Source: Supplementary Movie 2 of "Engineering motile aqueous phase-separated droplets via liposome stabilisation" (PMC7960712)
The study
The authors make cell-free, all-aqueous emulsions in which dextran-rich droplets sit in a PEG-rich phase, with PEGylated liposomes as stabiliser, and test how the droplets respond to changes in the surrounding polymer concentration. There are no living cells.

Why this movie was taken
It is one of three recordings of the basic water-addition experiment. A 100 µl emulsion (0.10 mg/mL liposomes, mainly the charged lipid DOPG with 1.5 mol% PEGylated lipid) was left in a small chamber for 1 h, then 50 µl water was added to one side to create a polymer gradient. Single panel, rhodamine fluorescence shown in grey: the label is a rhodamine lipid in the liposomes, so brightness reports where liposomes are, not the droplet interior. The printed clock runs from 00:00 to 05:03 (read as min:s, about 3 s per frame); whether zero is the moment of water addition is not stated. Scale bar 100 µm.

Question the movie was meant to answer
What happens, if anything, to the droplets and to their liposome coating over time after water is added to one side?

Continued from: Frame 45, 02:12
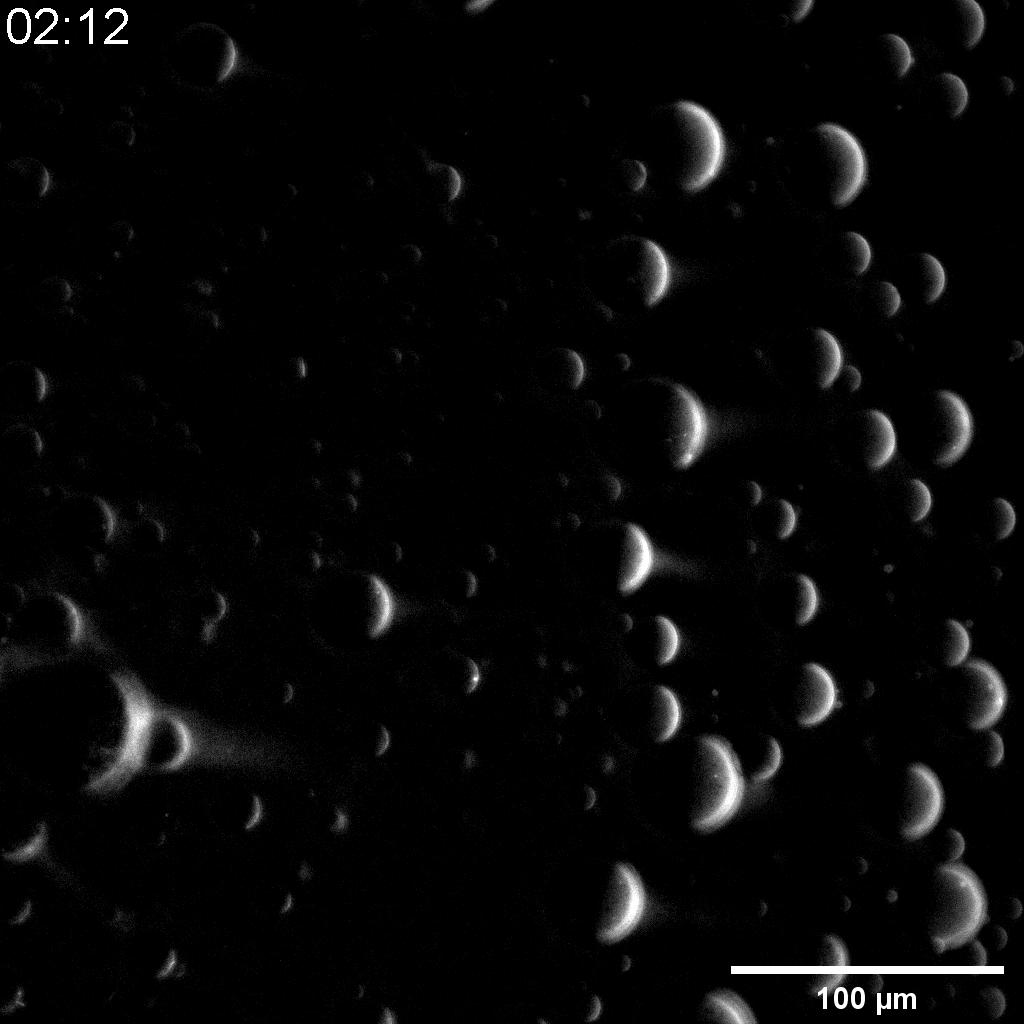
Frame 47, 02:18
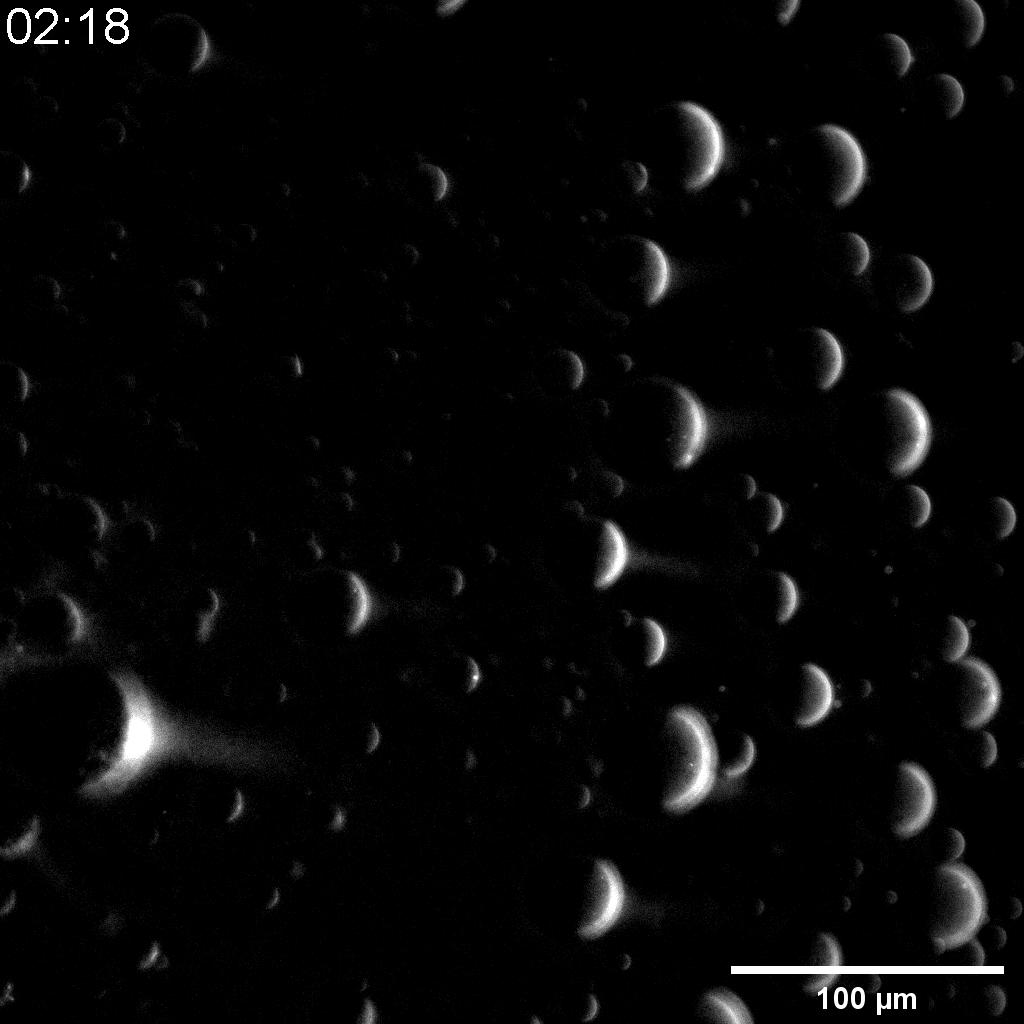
Unequal propulsion keeps pressing droplets together: five pairs coalesce in 6 s, four of them by 02:15. The follower that resisted at the stalled droplet's cap fuses by 02:18. Its outline disappears and a dense rhodamine-lipid patch replaces it, probably the follower's coat and plume liposomes gathered onto an already crowded cap. A liposome-rich gap can therefore delay fusion but not prevent it, if that gap caused the delay.

The large mover meanwhile fuses with a capped neighbour ahead and to one side, while the follower in its haze remains separate. This suggests the mover's exposed front is an easier place to fuse than its crowded rear. The product's coat first reaches around the flank nearest the absorbed droplet, then becomes a more even rear band by 02:18, consistent with surface flow redistributing liposomes.

The mid-field droplet and the faster dense-group droplets make about 1.3–1.6 µm/s, and a smaller one behind reaches 1.1. Several large capped neighbours still do not move, including one with a clear plume, so surface flow and travel remain uncoupled there.

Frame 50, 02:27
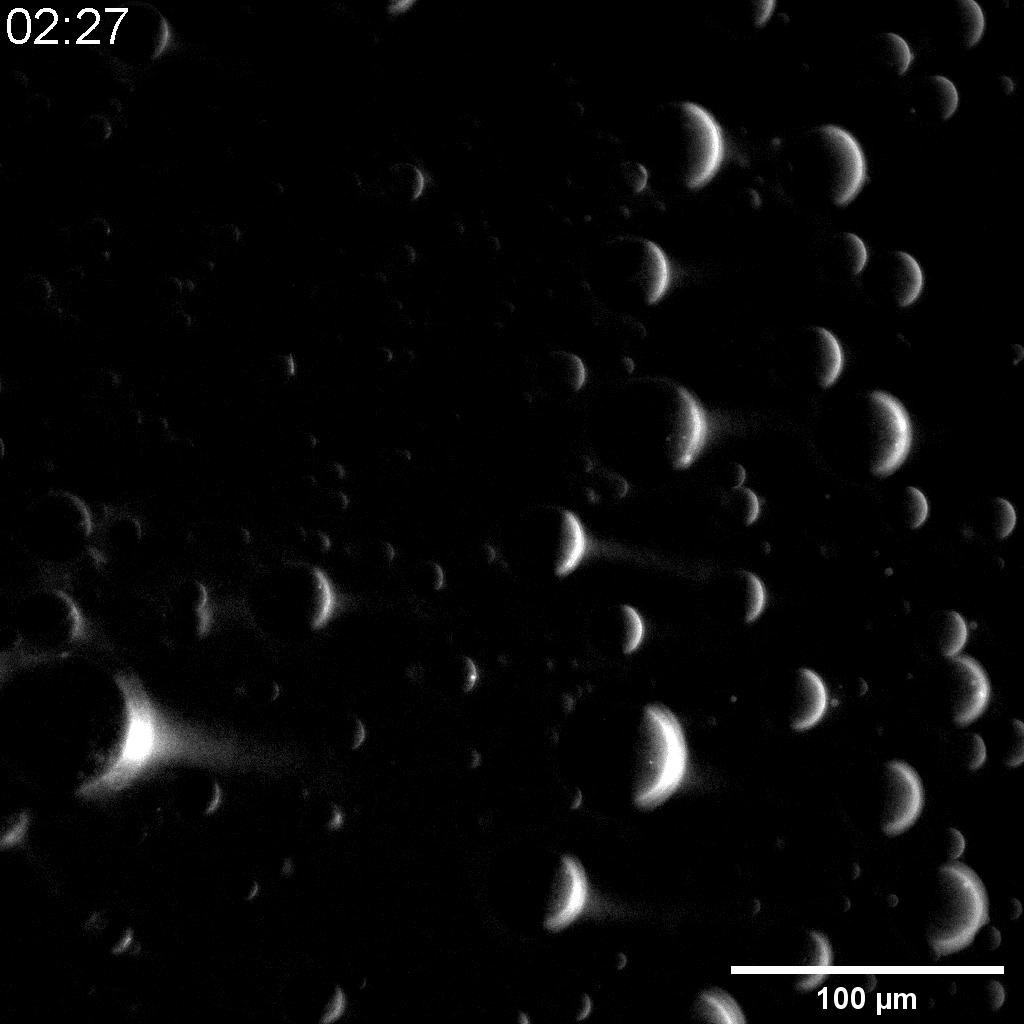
Coalescence catches up with the last resisting pair, and the merged droplet then accelerates. The follower held in the large mover's haze fuses by 02:21, about 9 s after reaching it, so the crowded rear again delays contact without preventing it. The product's rear edge hardly advances during fusion, as expected when volume is added behind. It then travels at about 1.8 µm/s while its cap brightens and thickens, consistent with pooled liposomes being swept back and a larger radius giving stronger propulsion. A smaller droplet at the front of the neighbour above is also lost by 02:21, probably absorbed.

The gradient is recruiting deeper droplets: a large, capped one behind a stationary, plume-bearing droplet makes about 0.8 µm/s, and several farther back creep at 0.4–0.5. The two faster dense-group droplets reach 1.5–1.7 µm/s, the upper one leaving a liposome trail roughly 50 µm long. The stalled largest droplet and several other large ones still do not advance.

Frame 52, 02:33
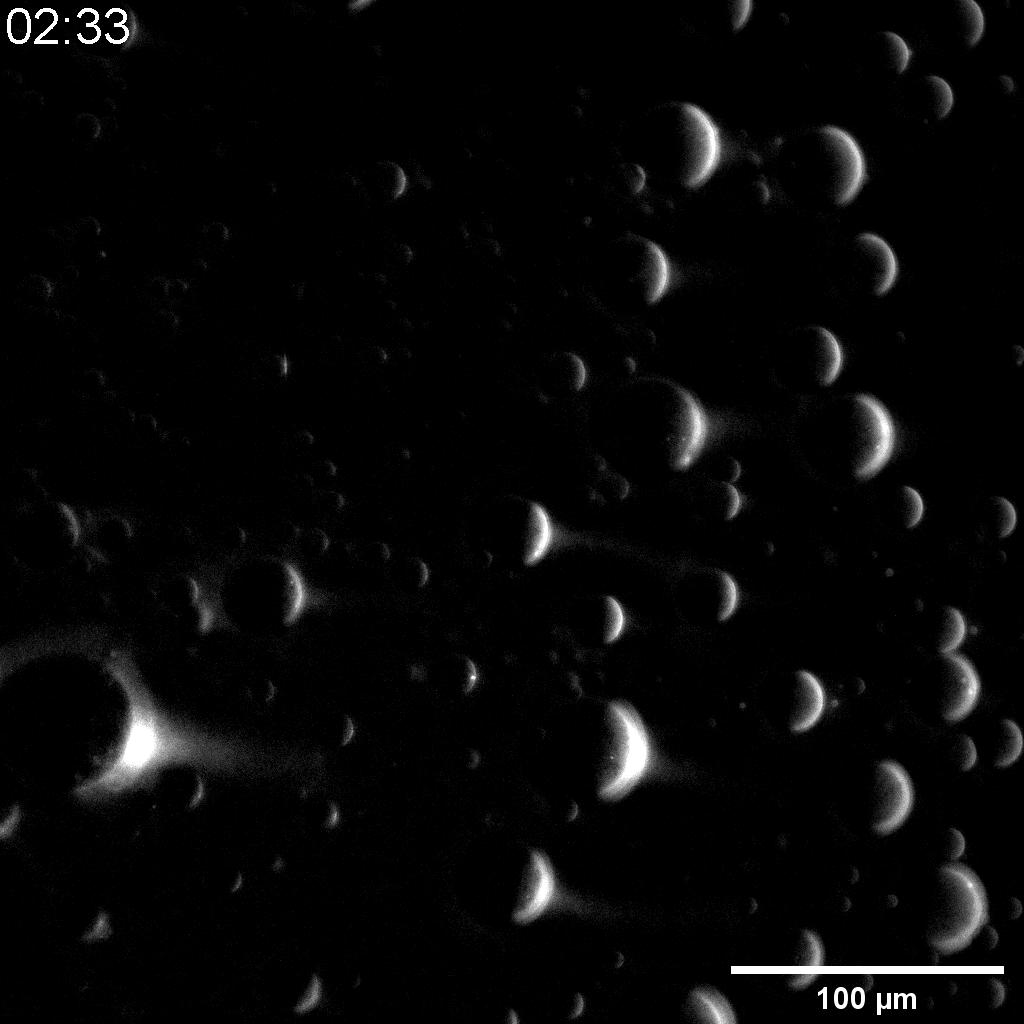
The gradient is still strengthening propulsion along the front of the dense group. The large merged droplet now reaches about 2.2 µm/s and grows a clear liposome tail, while the two faster droplets with tails make about 2.0, a smaller one about 1.7 and the mid-field droplet about 1.8. Behind them, the large deeper droplet rises to roughly 1.0 µm/s. Its plume-bearing neighbours stay put, so local resistance still seems to hold them.

Two more pairs coalesce. Deep in the group, a larger follower closes on a smaller droplet and they become one, with a single rear cap, by 02:33. By 02:30 a capped droplet touching the stalled largest droplet's flank disappears, probably absorbed. Liposome haze then brightens along that flank and persists at 02:33, so re-gathering there may be slower than the usual 3 s, perhaps because the rear is already crowded.

The mid-field droplet now presses its bare front, dark against liposome haze, toward the capped pair ahead, but remains separate.

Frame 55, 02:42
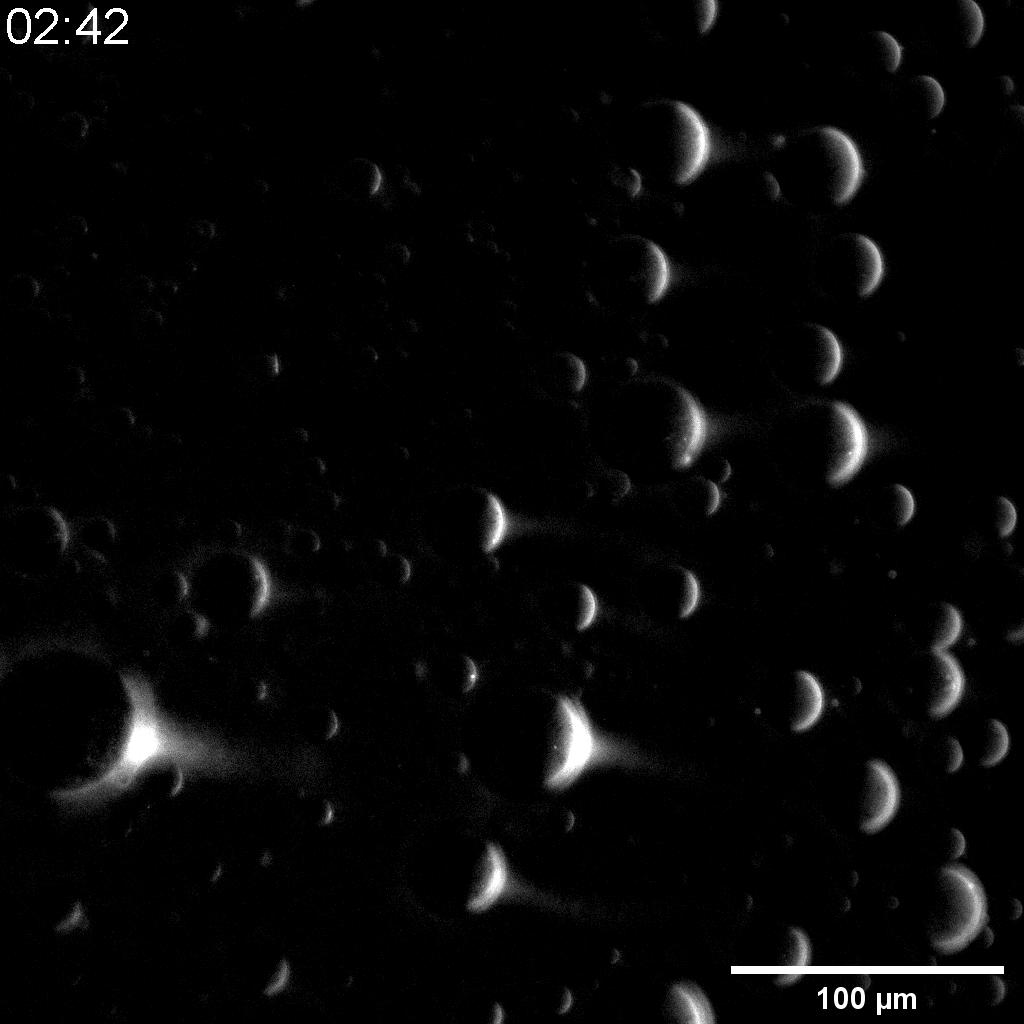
The gradient continues to pull the leading edge of the dense group, but the speeds there are levelling off while deeper droplets speed up. The large merged droplet makes about 2.3 µm/s, and its cap tapers into a longer, brighter liposome tail. The two smaller tailed droplets hold at 1.8–2.0. Farther back, the large mobile droplet reaches about 1.1 µm/s and gains haze, and a large plume-bearing one near the top, almost still until now, creeps at about 0.4. This weakens permanent pinning as the explanation there: drive may be overcoming resistance. Two other large plume-bearing droplets remain fixed.

I see no clear merger between sizeable droplets. Small droplets beside the large mover shift outward by roughly 4–7 µm as it passes, probably displaced by its flow instead of absorbed. The mid-field droplet slows to about 1.5 µm/s as its bare front reaches the capped pair, yet all three stay distinct, so even front-to-back contact can last several seconds, perhaps because the PEG film drains slowly or they lie at different depths.

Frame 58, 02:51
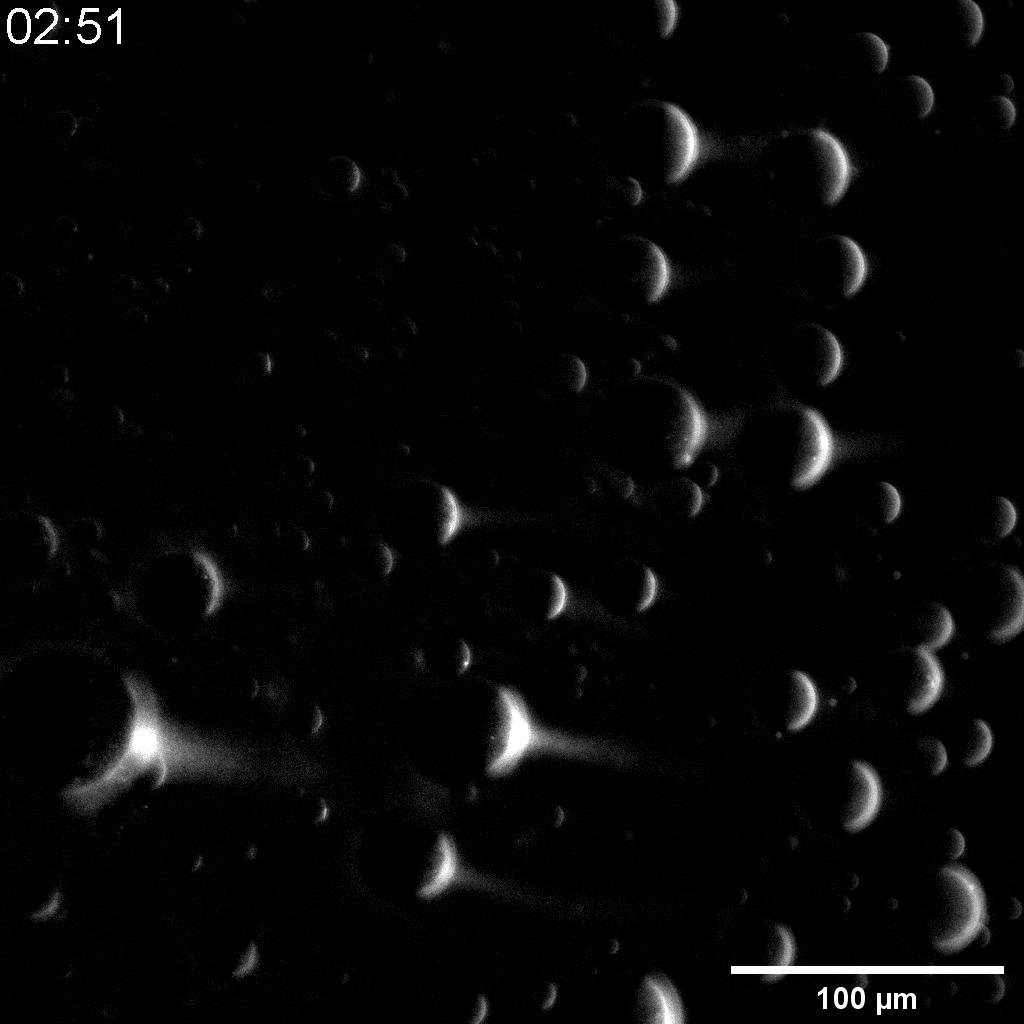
The gradient now drives deeper droplets faster, and the blocked mid-field contact appears to give way. The mid-field droplet's two small capped neighbours are no longer distinct by 02:48, so both were probably absorbed after several seconds of contact. It averages about 1.9 µm/s across the interval, up from 1.5, with a single rear cap, consistent with slow film drainage followed by fusion.

The large merged droplet reaches about 2.5 µm/s as its liposome tail lengthens, while the two smaller tailed droplets hold near 1.9–2.0. The large deeper droplet quickens to about 1.4 and heads into the plume of a large droplet that remains fixed. Several droplets farther back now move at 0.5–0.75, so mobilisation is still spreading.

The stalled largest droplet keeps liposome haze along its flank, now drawn outward, about 20 s after the probable merger there. This supports slower re-gathering on its crowded coat. A small capped droplet drifts against that coat but remains distinguishable.

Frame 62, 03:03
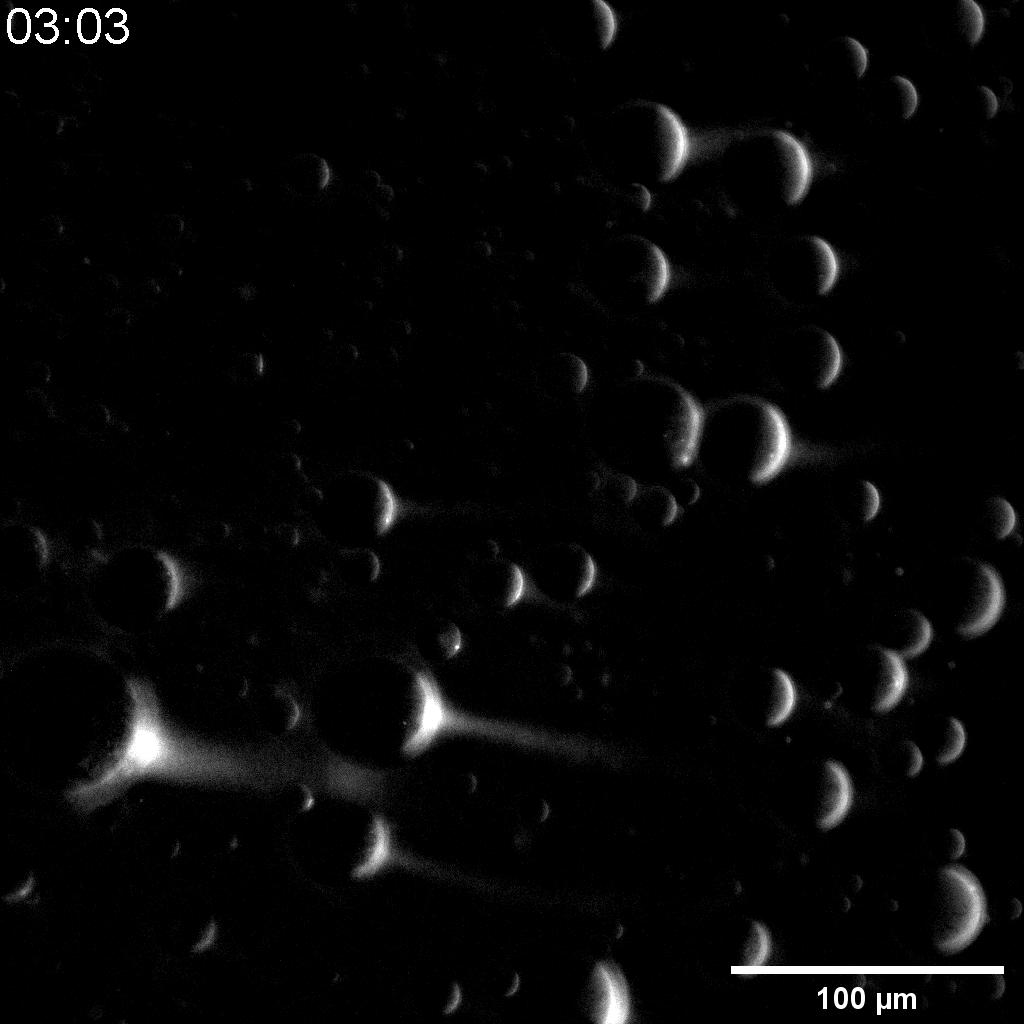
Propulsion is still strengthening deep in the emulsion, probably because the polymer gradient is steepening there. The large merged droplet reaches about 2.7 µm/s, and its liposome tail stretches further. The smaller tailed droplets in front hold near 2.0–2.1, while many deeper ones now make 0.6–1.0. A few large droplets remain fixed among moving neighbours, so local resistance still matters.

Unequal speeds set up three front-to-back encounters, all without fusion so far. The large deeper droplet, at roughly 1.25 µm/s, has crossed the fixed droplet's plume and presses its bare front against the cap, squeezing out the hazy gap. A similar follower closes on the creeping droplet near the top, and another at about 1.9 µm/s nearly reaches a slower tailed leader.

The small droplet against the stalled largest droplet's coat is no longer distinguishable, so it was probably absorbed. Farther back, that droplet's plume brightens where two movers pass on either side, and its haze shifts forward with them, suggesting that their flow drags and squeezes liposomes already shed into the PEG phase.

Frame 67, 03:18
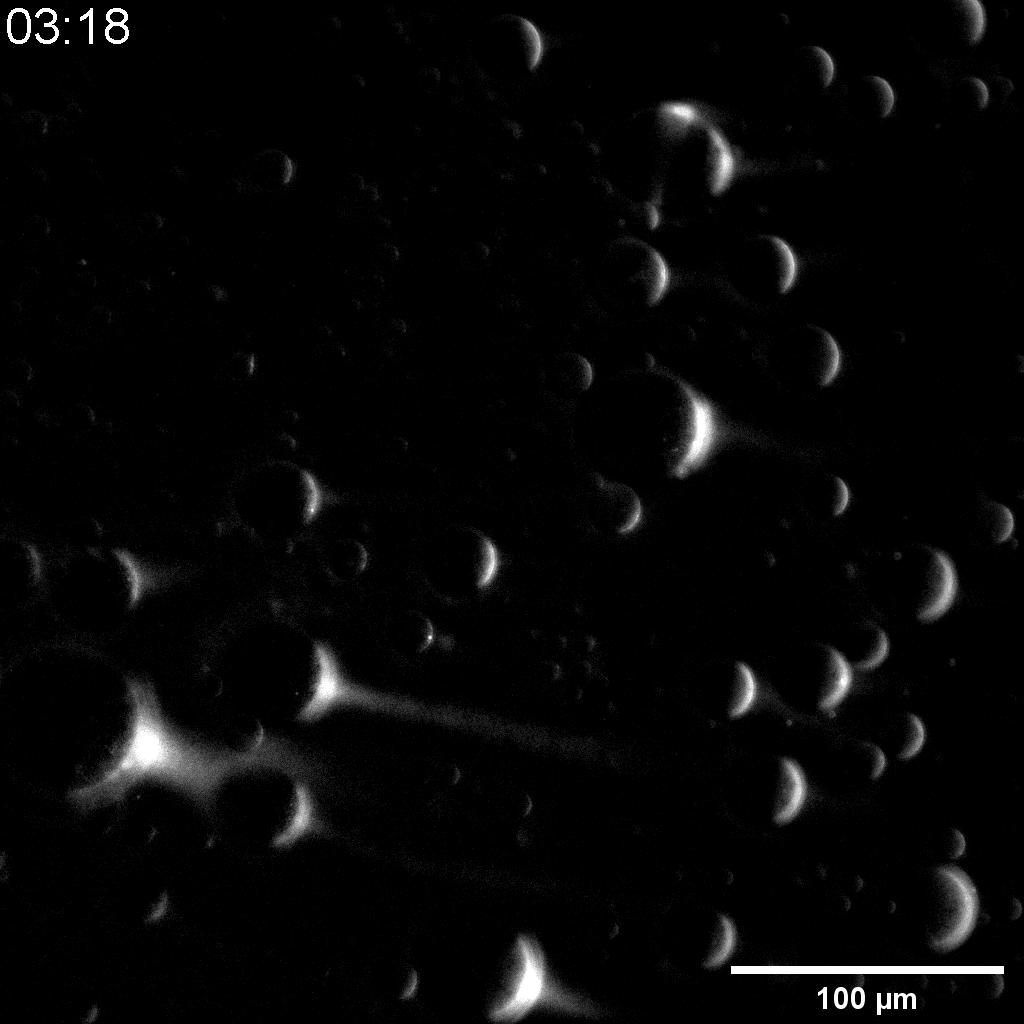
The pressed contacts now give way: all three front-to-back encounters from the last note end in fusion, though at different delays. The fixed droplet and its follower merge by 03:06, the slower tailed leader and its pursuer between 03:15 and 03:18, and the creeping pair near the top also by 03:18. That supports slow drainage of a liposome-rich or PEG film before rupture.

The top pair is caught mid-rearrangement. Its rear cap is joined by a bright patch on one flank, probably the leader's old coat pushed aside and not yet swept back. The product of the fixed droplet already has one brighter rear cap, yet it barely advances afterward, so added size does not free it, consistent with chamber contact.

Propulsion is levelling off at the front, with the large merged droplet steady near 2.7 µm/s, while several deeper droplets rise to 1.0–1.4. The bottom droplet, near 2 µm/s, tapers its cap into a new tail. The two movers pinch and bend the stalled droplet's plume.

